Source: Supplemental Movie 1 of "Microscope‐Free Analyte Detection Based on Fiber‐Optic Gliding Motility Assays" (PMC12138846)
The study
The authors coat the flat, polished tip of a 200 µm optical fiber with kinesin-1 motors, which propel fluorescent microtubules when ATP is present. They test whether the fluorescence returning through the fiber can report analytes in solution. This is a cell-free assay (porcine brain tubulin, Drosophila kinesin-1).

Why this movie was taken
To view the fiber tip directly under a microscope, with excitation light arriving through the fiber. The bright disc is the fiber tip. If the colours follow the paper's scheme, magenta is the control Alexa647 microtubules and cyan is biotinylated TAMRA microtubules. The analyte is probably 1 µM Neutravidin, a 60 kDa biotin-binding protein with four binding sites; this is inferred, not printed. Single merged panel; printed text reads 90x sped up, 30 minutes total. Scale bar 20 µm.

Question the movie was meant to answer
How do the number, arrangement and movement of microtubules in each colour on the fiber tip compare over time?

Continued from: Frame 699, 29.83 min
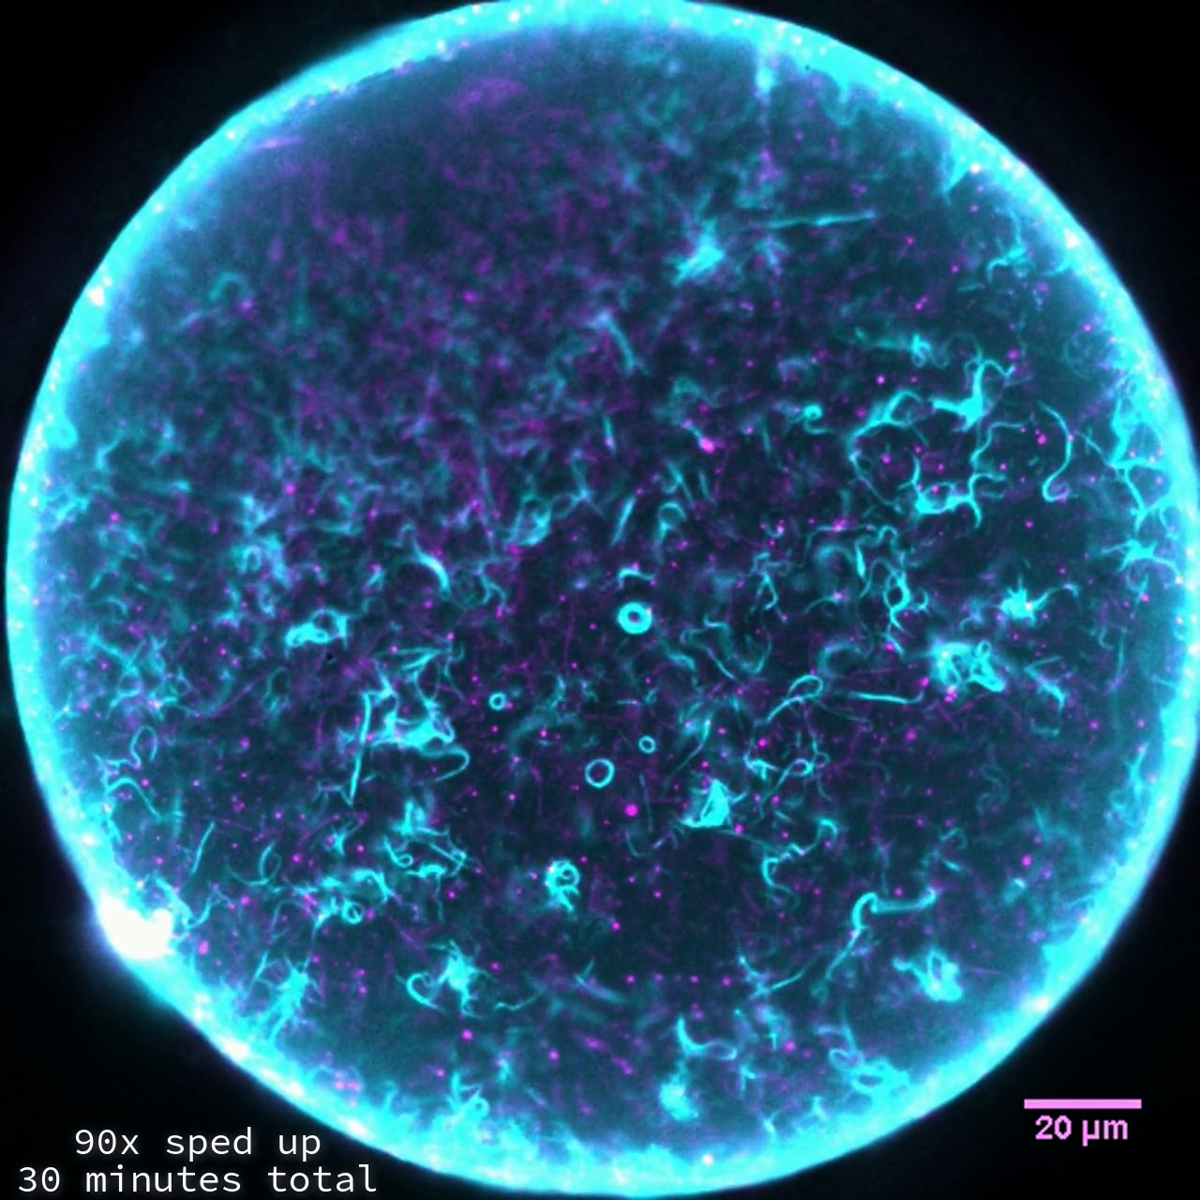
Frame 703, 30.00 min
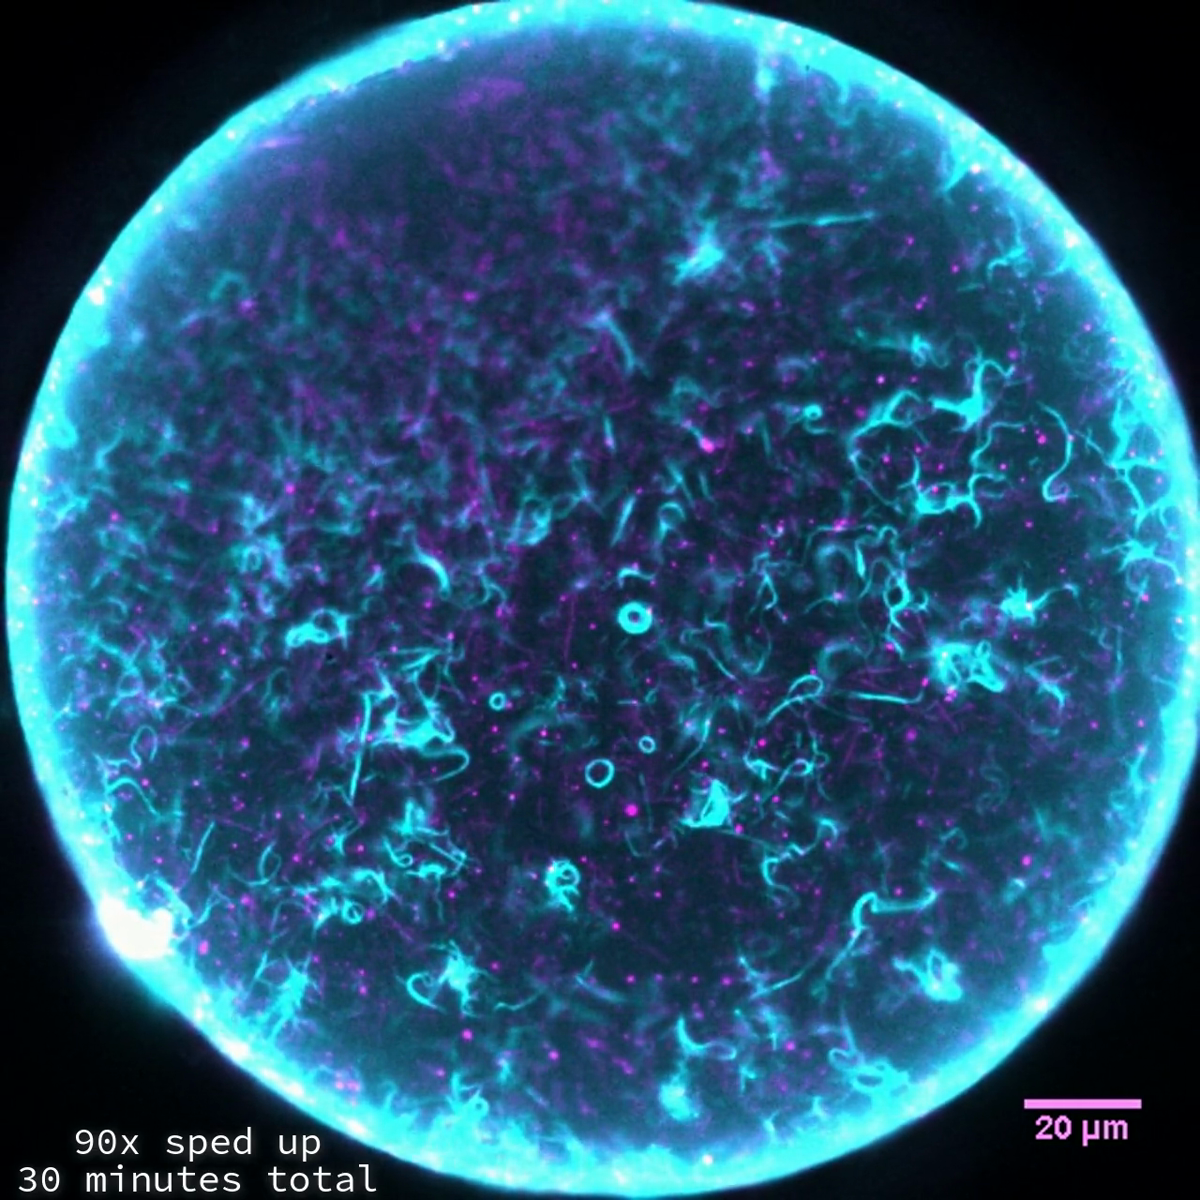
The TAMRA network stays arrested over these last ten seconds, long enough for unhindered kinesin-1 to carry a filament several micrometres. The annulus, the three smaller rings, the taut framework and the large clumps all keep their outlines, so motor pull is still probably balanced by Neutravidin-biotin links or other anchors. Ring rotation remains unresolved.

Alexa647 filaments behave less uniformly. Short segments near the lower edge change or disappear, and the fine mesh between the annulus and the bare patch differs, which fits residual gliding, although soft focus there limits tracking. However, one faint, straight Alexa647 filament just beside and below the annulus keeps its place throughout, so it is probably held by inactive motors or surface defects. My earlier contrast between a moving control and an arrested sensor was therefore too clean: some control filaments also stall, but without forming the rings and clumps that most strongly suggest crosslinking.

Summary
Anchored kinesin-1 uses ATP to slide microtubules across the fiber tip. If the paper's labels apply, TAMRA filaments carry biotin that Neutravidin can bind, while Alexa647 filaments do not. Bound analyte can slow kinesin as a roadblock (PMC12100704) and, with four binding sites, can link filaments. Motors would then bend and gather held filaments, and links would keep the new shape.

Both populations began as a dense shared mesh (0 min). By 1.8–3.3 min, TAMRA filaments had gathered into cords, hooks and coils, while Alexa647 stayed a fine, changing mesh. From 6 to 14 min, TAMRA condensed into rings and knots, although some cords broke and one small ring opened. Alexa647 meanwhile piled up along a bare patch. At 14.3 min an abrupt shift of the fiber came with rearranged loose strands, through mechanical disturbance or a recording pause. The pile-up collapsed at about 18.0–18.6 min and was almost gone by 20 min. From about 22 min the TAMRA core was nearly arrested; one loop still pushed outward until about 24 min. Some Alexa647 filaments moved to the end, but their mesh had thinned.

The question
The movie answers this partly. Arrangement is clear: the populations share a mesh at 0 min, TAMRA is cords and coils at 3.33 min, and rings and clumps hold from 14.27 to 30 min, while Alexa647 never coils. Movement is moderately clear: TAMRA changes more slowly than Alexa647 from the first minute and becomes mostly fixed, while Alexa647 keeps rearranging, though puncta and at least one filament stall. Number is weakest: filaments cannot be counted. Alexa647 signal falls by more than half between 4.5 and 29 min, while persistent stuck puncta lose only about a tenth, so most of the fall is filament loss or redistribution rather than bleaching. TAMRA condensation hides its filament number. The companion single-label movie, probably Alexa647 only, also loses most of its visible filaments over 30 min and shows no such rings or clumps. Control thinning therefore does not need the sensor, whereas coiling probably does. Without an analyte-free two-colour movie, and with dye and analyte identities inferred, selective crosslinking or roadblocks are supported, not proven.

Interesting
1. TAMRA rings about 3–6 µm across persist from roughly 6 min to the end, although another ring opened. Link number may set their stability (moderately sure). One oval ring tilted by 30° near 14 min, fluctuated in shape, and was fixed by about 22 min, so true rotation is unproven. Varying biotin density or Neutravidin dose would test stability; sparse speckle labelling would show rotation.

2. Mainly Alexa647 filaments pile up beside the bare patch, then vanish within about two minutes. Filaments may stall where motors end, while held TAMRA cannot travel there (accumulation sure, mechanism a guess). Patterned motor-free zones, with and without analyte, would test this; focal stacks and controlled flow would show whether filaments detach.

3. The Alexa647 mesh thins while TAMRA clumps and Alexa647 puncta remain. Crosslinking may retain the sensor by giving each assembly more motor contacts, while single filaments detach or break (thinning sure, cause unsure). That would change the control-to-sensor ratio independently of any change in light collection. Swapping dyes, omitting analyte, and sampling released filaments would separate these causes.

